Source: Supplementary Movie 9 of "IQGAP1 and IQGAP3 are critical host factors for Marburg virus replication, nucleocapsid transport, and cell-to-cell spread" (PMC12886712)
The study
The authors use CRISPR/Cas9 to make human hepatoma (Huh-7) cell clones lacking IQGAP1, IQGAP3, both, or all three IQGAP proteins (scaffold proteins linked to actin dynamics), infect them with Marburg virus, and test which steps of the viral life cycle are affected.

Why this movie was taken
It belongs to a set of five (Movies 6-10) comparing control and knockout clones. The clone is not labelled; by order it is probably the IQGAP1 and IQGAP3 double knockout, but this is unsure. Living cells were infected with recombinant virus expressing VP30-GFP (green), which labels viral nucleocapsids (particles about 1 µm long) and also accumulates very brightly in viral inclusion bodies, where nucleocapsids form. Actin and the cell membrane are not labelled. Single green panel, fluorescence microscope, 63x oil objective, about 48 h after infection; one frame every 500 ms for 100 s (200 frames). No clock or scale bar.

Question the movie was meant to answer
How do nucleocapsids move inside the infected cell, how fast and how far, and does this differ between clones with and without IQGAP proteins?

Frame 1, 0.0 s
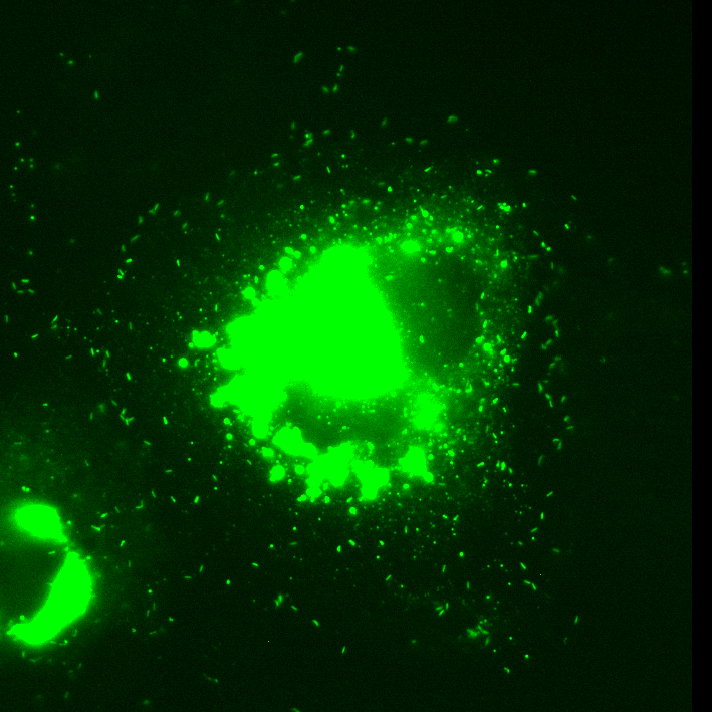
This human hepatoma cell is far into Marburg virus infection and already holds both the factory and its product. Inclusion bodies are dense assemblies of viral proteins and RNA where the genome is copied and packaged with NP, VP35, VP30, VP24 and L into rod-shaped nucleocapsids. VP30-GFP marks both: a huge inclusion mass fills much of the perinuclear region, with smaller, rounded or lobed inclusions around it, while hundreds of separate rods and dots lie in the cytoplasm. The rods are probably single nucleocapsids; dots could be rods seen end-on or small VP30 clusters. Two dim areas beside the mass are probably nuclei or lobes of one nucleus, which exclude the inclusions. The mass is saturated, so nucleocapsids inside it cannot be followed.

Many rods already lie far from the inclusions, some lined up in an arc that probably follows the unlabelled cell margin, where budding would occur. A neighbouring infected cell carries a crescent-shaped inclusion, so some outlying rods may belong to it or other cells.

In other work, released nucleocapsids travel by actin polymerization rather than along microtubules. The movie tests whether that transport persists in this clone, probably lacking IQGAP1 and IQGAP3. One frame shows distribution, not motion.

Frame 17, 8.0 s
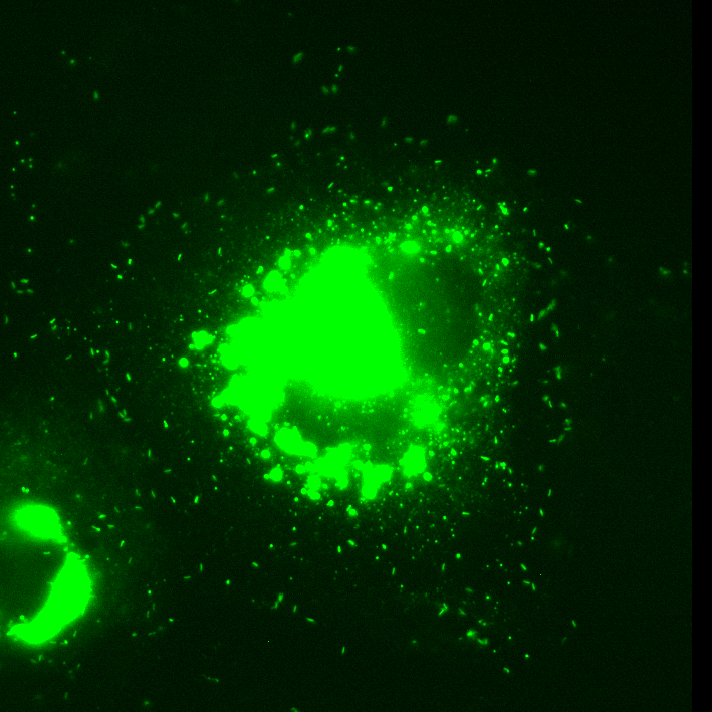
Nucleocapsids are mobile in this cell, in clearly different ways. A small minority run persistently through the cytoplasm. One rod outside the upper inclusions slides more than four rod lengths in 8 s, roughly 0.5 µm/s if a rod is about 1 µm, while another nearby heads back toward the inclusions. In other work, Marburg nucleocapsids move this way by actin polymerization, at about 300 nm/s on average (PMC4199773), so these are probably actin-driven runs, although actin is not labelled here. Runs point both toward and away from the mass.

Rods in the arc beside the nucleus-like area behave otherwise. They hop and turn by up to about a rod length from one 0.5 s frame to the next, with no sustained direction, yet stay within the same narrow strip. That looks like diffusion in a fluid space rather than transport along the cortex: perhaps unattached nucleocapsids in a fluid strip at the cell edge, or released virions trapped beside it.

Many of the most distant particles hardly move and could be tethered, outside the cell or in a neighbour. The large inclusion already changes contour on its cytoplasmic side, while its nucleus-facing border holds.

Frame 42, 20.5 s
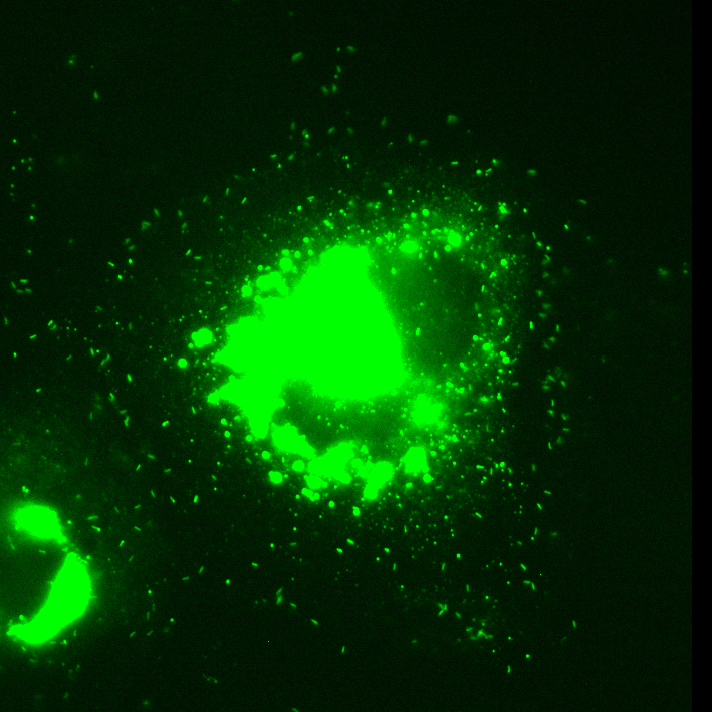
A nucleocapsid now leaves the neighbourhood of the inclusions. A rod that lay in the cleft beneath a lobe of the large mass slides out past a small round inclusion and travels about four rod lengths into open cytoplasm by 20.5 s. This is the clearest candidate for release so far, although saturation hides whether it came from inside the inclusion or only from between lobes. Elsewhere, the long-running rod above the inclusions covers another four to five rod lengths, and a second one near the outlying inclusions moves away about as far. These persistent, curving paths fit actin-driven transport and show that it is not abolished in this clone.

The arc rods still hop and turn at random within their strip, without net outward shift. The rod over the nucleus-like area turns but barely travels, and most of the farthest particles stay in place, so running, diffusing and stalled particles coexist.

The inclusion bodies keep deforming over seconds: rounded bulges on the cytoplasmic side of the large mass become more angular while its border beside the nucleus-like area holds. In other work, Ebola virus inclusions behave as liquid organelles (PMC10288931); here cytoplasmic flow or cytoskeletal forces probably pull on them. I see no clear fusion.

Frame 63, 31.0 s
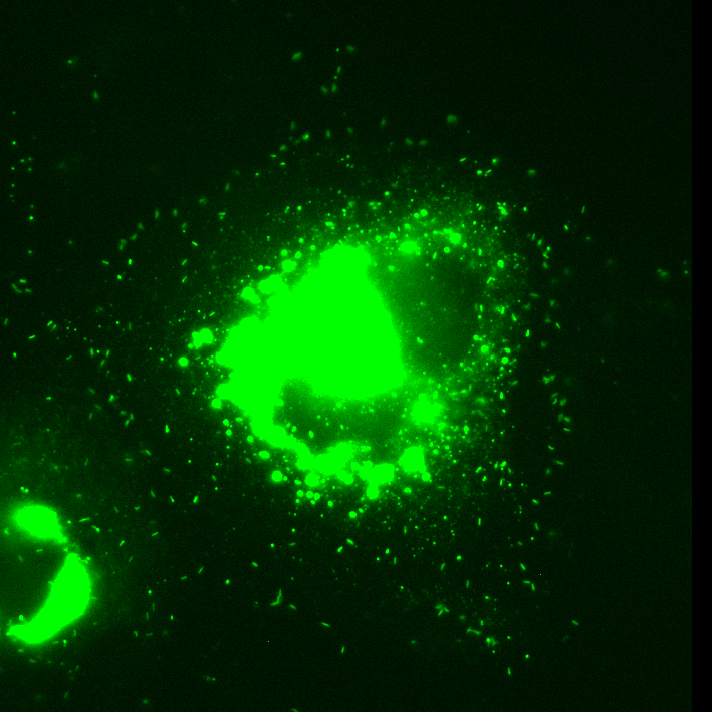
The inclusion bodies keep remodelling, and their contacts change in both directions. On the cytoplasmic side of the large mass, pointed projections draw back into blunter lobes. Below it, the gap to a neighbouring inclusion closes by about 27 s, so the two now appear as one continuous strand. Meanwhile, a lumpy cluster at the lower edge resolves into separate round beads. Blunting and contact fit liquid-like material rounding up once a pull relaxes, but saturation and overlap in depth mean I cannot call the joining true fusion. The side facing the nucleus-like area hardly changes, so the mass is probably deformed mainly by the active cytoplasm around it.

Nucleocapsid transport continues in the surrounding cytoplasm. The rod that left the cleft beside the large mass and the long-running rod above the inclusions each advance about another four rod lengths in 10.5 s, nearly 0.4 µm/s if a rod is about 1 µm, while others run in different directions. Rods along the presumed margin, and a small group at the lower periphery, only reshuffle every 0.5 s, so lines that form there are chance alignments of diffusing particles. The rod over the nucleus-like area drifts about one and a half rod lengths at most, and the most distant particles remain fixed.

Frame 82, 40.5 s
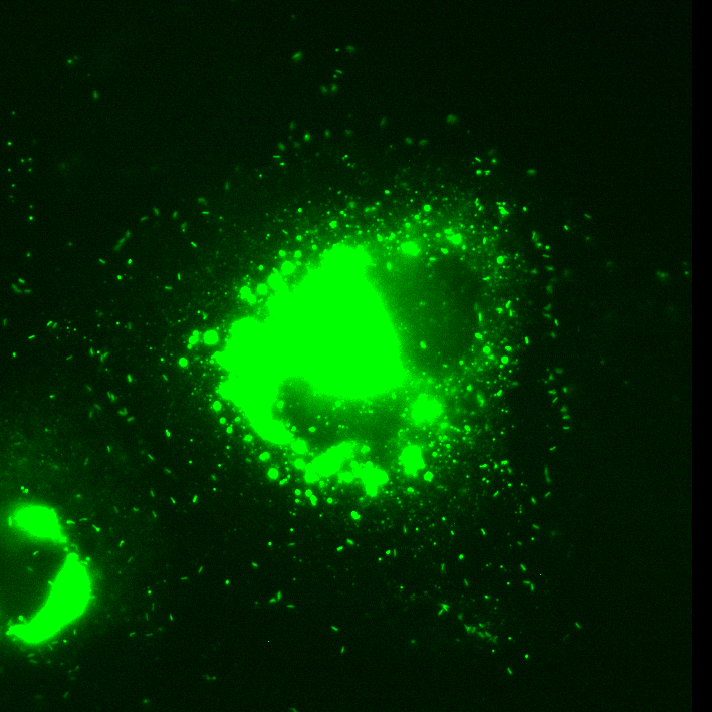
The inclusion bodies now come apart more than they join. The strand linking the large mass to its lower neighbour thins and opens into a gap about halfway through this interval, leaving a few small rounded inclusions between them. The joining I described at 31.0 s was therefore reversible contact or a thin bridge, not lasting fusion. Lumps along the upper cytoplasmic edge and in the nearby outlying cluster also resolve into rounder beads. Cytoplasmic forces probably pull neighbouring inclusions apart and surface tension rounds them, although vertical shifts could also reveal gaps that were already there.

Nucleocapsids still run through the cytoplasm in both directions. The rod that came from the cleft beside the large mass continues about three rod lengths farther from it, while another, just beyond the upper inclusions, moves nearly four rod lengths toward the mass in 9.5 s. Transport here is thus directed for each rod but not uniformly outward, probably because the actin driving it has no single orientation. Along the presumed margin and in the lower peripheral group, rods change place and angle every 0.5 s; a single file there lasts no longer than that and does not show guidance. The rod over the nucleus-like area drifts less than one rod length, and most distant particles stay in place.

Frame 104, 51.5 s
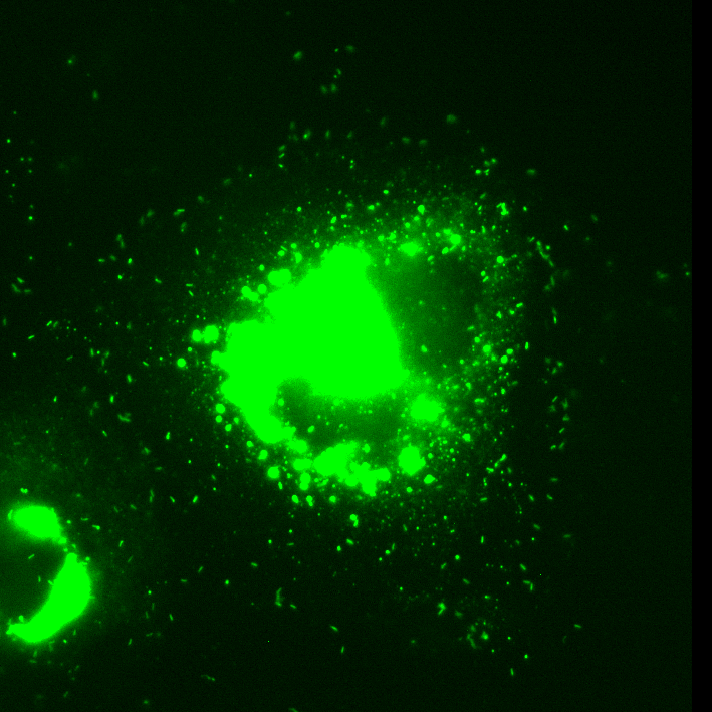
The small inclusion bodies now tend to gather rather than separate, so their contacts still change in both directions. In the outlying cluster, small lumps beside the largest bead become one rounder bead within about 4 s, compatible with coalescence of liquid-like material, although overlap in depth could look the same. That bead then sits against its larger neighbour without visibly merging. Two beads along the upper cytoplasmic edge similarly come together as a doublet, so contact alone does not bring rapid fusion. The large mass changes little, especially on its nucleus-facing side.

Nucleocapsids keep running in the cytoplasm around the inclusions: the long-running rod above them and the rod that came from the cleft each cover about another four rod lengths, both heading for the outer cytoplasm. These two have now travelled persistently for over 40 s, far beyond diffusion, which supports continued active transport in this clone. Along the presumed margin the rods still reshuffle from frame to frame, so the curved chain at its upper end is a momentary grouping, as is the cluster at the lower periphery. The rod over the nucleus-like area and most distant particles barely move.

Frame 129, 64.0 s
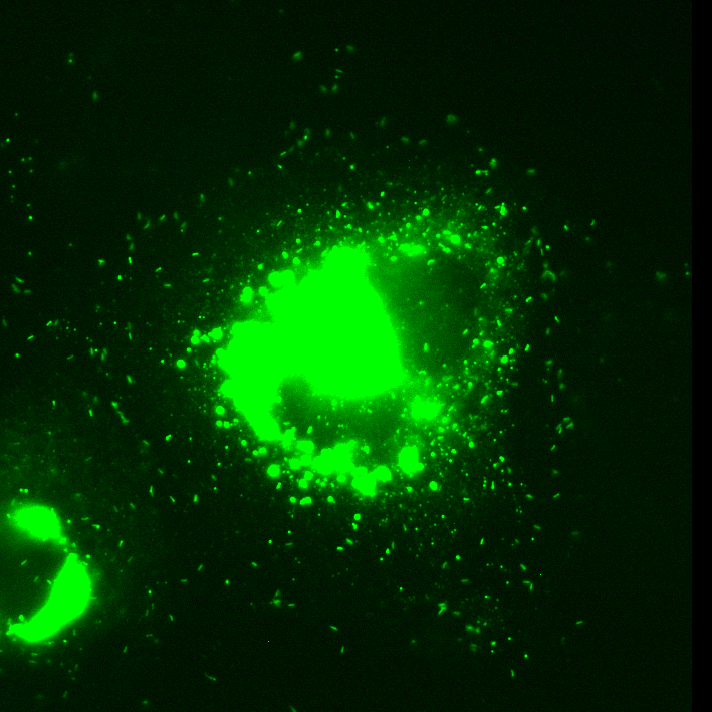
The inclusion bodies again separate into smaller units, which weakens my last reading. By about 58 s the merged bead in the outlying cluster has split into two and its larger neighbour has begun to shed a fragment, leaving a row of beads by 64.0 s, so the apparent coalescence I described at 51.5 s was more probably close contact or overlap in depth. The inclusions below the nucleus-like areas also show deeper clefts between rounded lobes. Cytoplasmic forces probably keep rearranging adhering droplets without completing fusion, while the large mass holds its nucleus-facing border.

The nucleocapsid that came from the cleft beside the large mass now reaches the far flank of the cell, covering about five rod lengths in 12.5 s, and turns to run along that flank. In other work, nucleocapsids move from the cell centre to the margin and then along the plasma membrane (PMC4199773), and this path looks similar, although no membrane is labelled. A second rod moves about four rod lengths outward from the upper inclusions. Along the presumed margin on the nucleus side, the rods only reshuffle at random within their strip. I see no identifiable budding. The rod over the nucleus-like area mostly turns in place, and most distant particles remain fixed.

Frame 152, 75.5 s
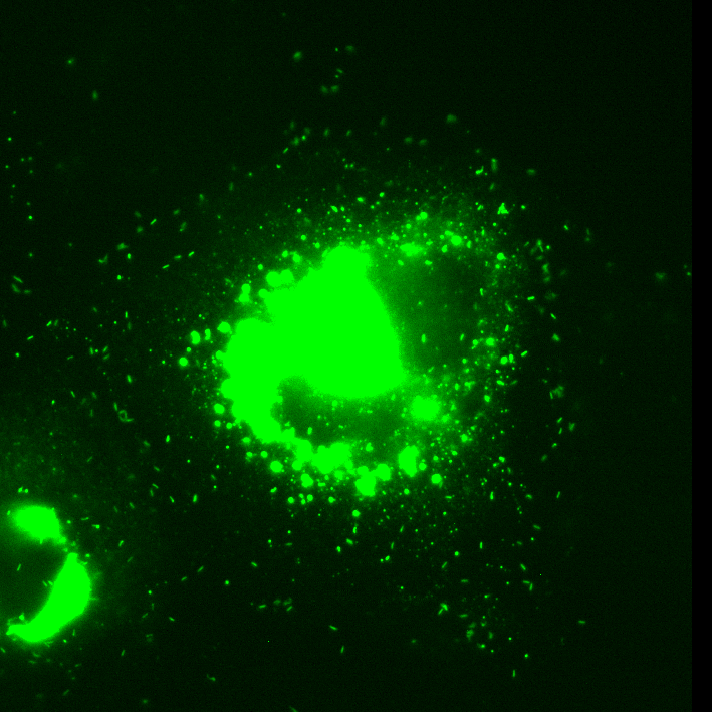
The inclusion bodies make contact again where they had parted: from about 74 s the lower arm of the large mass and the small inclusions below it form a nearly continuous strand, as at 31.0 s. Such repeated joining and parting favours sticky, reversible contact over completed fusion, although overlap in depth remains possible. In the outlying cluster, the row opens out and one rounded bead ends up closer to the large mass without merging.

Nucleocapsids still run in opposing directions. The rod that came from the cleft follows the far flank for about three more rod lengths, another above the inclusions covers about four, and one in the cytoplasm between that flank and the mass moves more than three rod lengths toward the mass. Other rods only diffuse: those along the presumed margin and the lower periphery reshuffle every 0.5 s, and on the opposite flank a line of rods becomes a loop and then a knot in three successive frames, so neither shape is a stable assembly. The rod over the nucleus-like area drifts a little over one rod length in 11.5 s, back toward its starting point, slower than the running rods. Most distant particles stay fixed.

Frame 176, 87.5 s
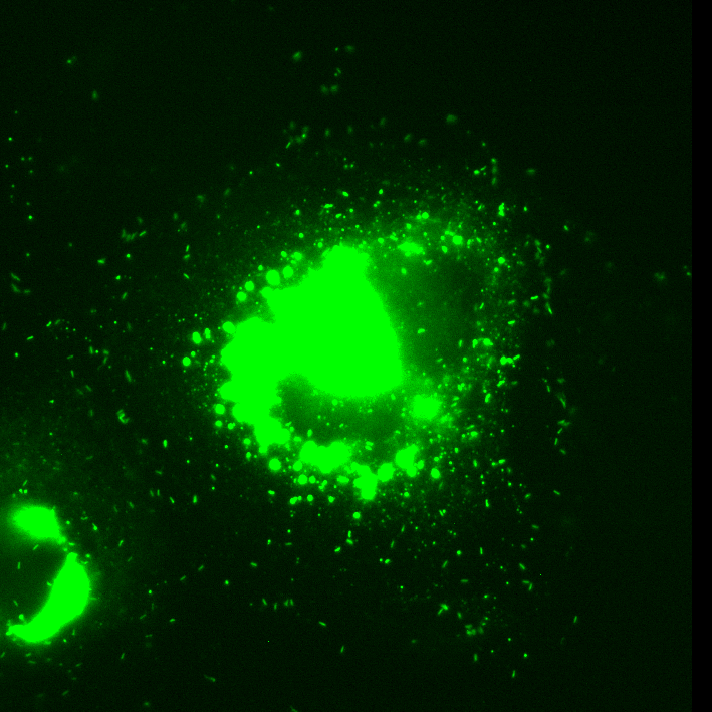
The inclusion bodies part again: by about 81.5 s the strand between the lower arm of the large mass and the inclusions below it has opened, leaving small round beads in the gap. Lumps along the upper cytoplasmic edge also resolve into separate round bodies. This second cycle of contact and parting strengthens the case for reversible adhesion over fusion, probably driven by the moving cytoplasm, though depth overlap still cannot be excluded. The nucleus-facing border holds.

Nucleocapsid transport goes on at a similar pace. The rod on the far flank advances about another three rod lengths along it, while one that was moving outward nearby has turned and covers more than three rod lengths back toward the inclusions, showing that a run can reverse its heading relative to the mass. Rods along the presumed margin and at the lower periphery keep hopping and turning at random; the file and row seen there at 87.5 s are momentary. On the opposite flank a knot of rods persists for at least several frames. The rod over the nucleus-like area turns and drifts about one rod length, and most distant particles stay fixed.

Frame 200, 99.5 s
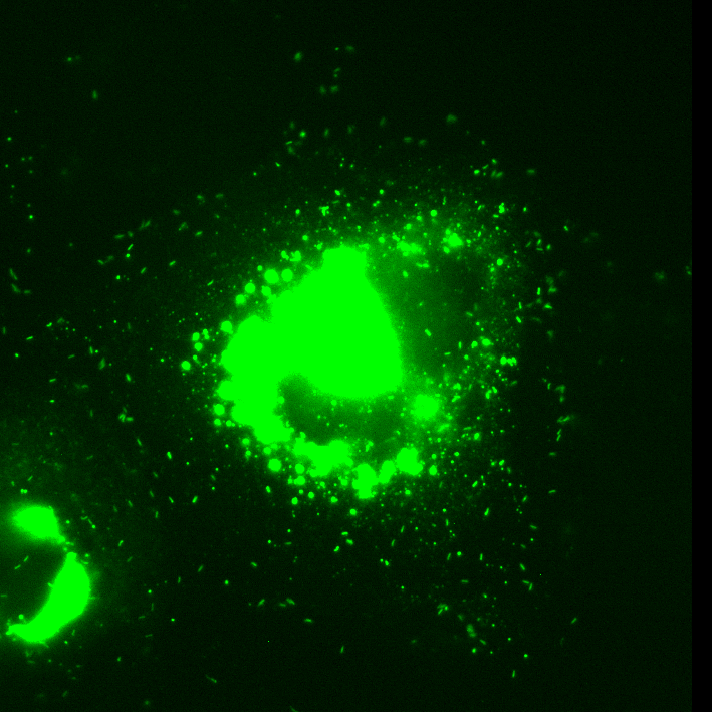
Nucleocapsids are still mobile as the movie ends. The rod that came from the cleft beside the large mass covers about five rod lengths in the last 12 s and has now travelled for over 90 s, some 30 rod lengths in all (about 30 µm if a rod is 1 µm), first away from the inclusion and then along the far flank. Another rod crosses about four rod lengths toward the mass, and one below the nucleus-like area moves about three rod lengths outward. By contrast, rods along the presumed margin have stayed within the same strip while reshuffling every 0.5 s, which fits diffusion in a confined fluid space better than a shared cortical path. The rod over the nucleus-like area turns and drifts about one rod length, and most distant particles stay fixed.

The inclusion below the large mass sends a lobe back toward its lower arm, narrowing the gap without clearly closing it, and beads in the outlying cluster realign. The nucleus-facing border holds.

Across 100 s, this clone, probably lacking IQGAP1 and IQGAP3, retains long, directed nucleocapsid runs, though few particles make them at any moment. Runs go both outward and inward, and I see no budding.

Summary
Marburg virus copies and packages its genome in inclusion bodies, and the finished nucleocapsids must then reach the plasma membrane to bud. VP30-GFP marks both stages. At 0.0 s, a huge perinuclear inclusion mass, many smaller inclusions and hundreds of outlying rods and dots were already present. A small minority of rods ran persistently through the cytoplasm throughout. One came out of a cleft beside the large mass at about 8 s, crossed to the far flank by about 60 s and followed it until 99.5 s. Rods in the arc along the presumed cell margin instead hopped and turned every 0.5 s within one narrow strip, like diffusing particles. Many distant particles stayed fixed, and no budding was visible.

The inclusions also changed. Their cytoplasmic side deformed from the first seconds, becoming angular by 20.5 s and blunter by 31.0 s, while the nucleus-facing border held. The gap below the large mass closed at about 27 s, opened by 36 s, closed again at about 74 s and reopened by about 81.5 s, which fits reversible contact better than completed fusion.

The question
The movie answers how nucleocapsids move, and only hints at any clone difference. About twenty of some 500 followed particles (rods, dots and small inclusions) were running in any 8-13 s interval. Typical runs covered 0.2-0.4 rod lengths per second, about 200-400 nm/s if a rod is 1 µm; slower runs were not counted. This matches 304 ± 99 nm/s for wild-type virus in other work (PMC4199773). The longest clear path was about 30 rod lengths. Runs went outward and inward, with outward somewhat commoner. The rod over the nucleus-like area drifted back and forth over a little more than two rod lengths.

Long, fast transport therefore persists in this clone, probably lacking IQGAP1 and IQGAP3. Counted the same way, about 10% of followed particles made a run here, against about 20% in Movie 6 (probably the control, by order) and 9-20% in the other three movies, with similar run speeds. Fewer running particles could mean weaker recruitment to actin without IQGAP: in other work IQGAP1 trails moving nucleocapsids and its depletion lowers virus release (PMC4199773). With one movie per clone, different crowding and uncertain clone identity, it could equally be cell-to-cell variation.

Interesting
1. Small inclusions look more like separate round beads at the end than at the start, especially along the upper cytoplasmic edge (0.0 versus 99.5 s). Falling cytoplasmic tension, or illumination stress, could let surface tension dominate; bleaching of about 12% also shrinks the glow between beads. Rounding is moderately sure, its cause unsure. Test: lower light doses, actin or myosin inhibitors, confocal stacks and photobleaching recovery.

2. Arc rods diffuse quickly for 100 s without leaving their strip, unlike the running rods nearby. They could be nucleocapsids in a fluid strip cut off from the actin network, or released virions trapped beside the cell. Similar flickering patches occur in Movie 6, so they need not reflect IQGAP loss. The random motion is fairly sure, the compartment unknown. Test: label membrane, actin and VP40, wash the cells gently, and use total internal reflection (TIRF) imaging.

3. The inclusion mass deforms on its cytoplasmic side but not beside the nucleus-like area, perhaps because the nucleus or its surrounding filaments support it. The asymmetry is fairly sure within the limits of saturation, the cause speculative. Test: label DNA, lamin and vimentin, shorten the exposure, and disrupt each filament system.

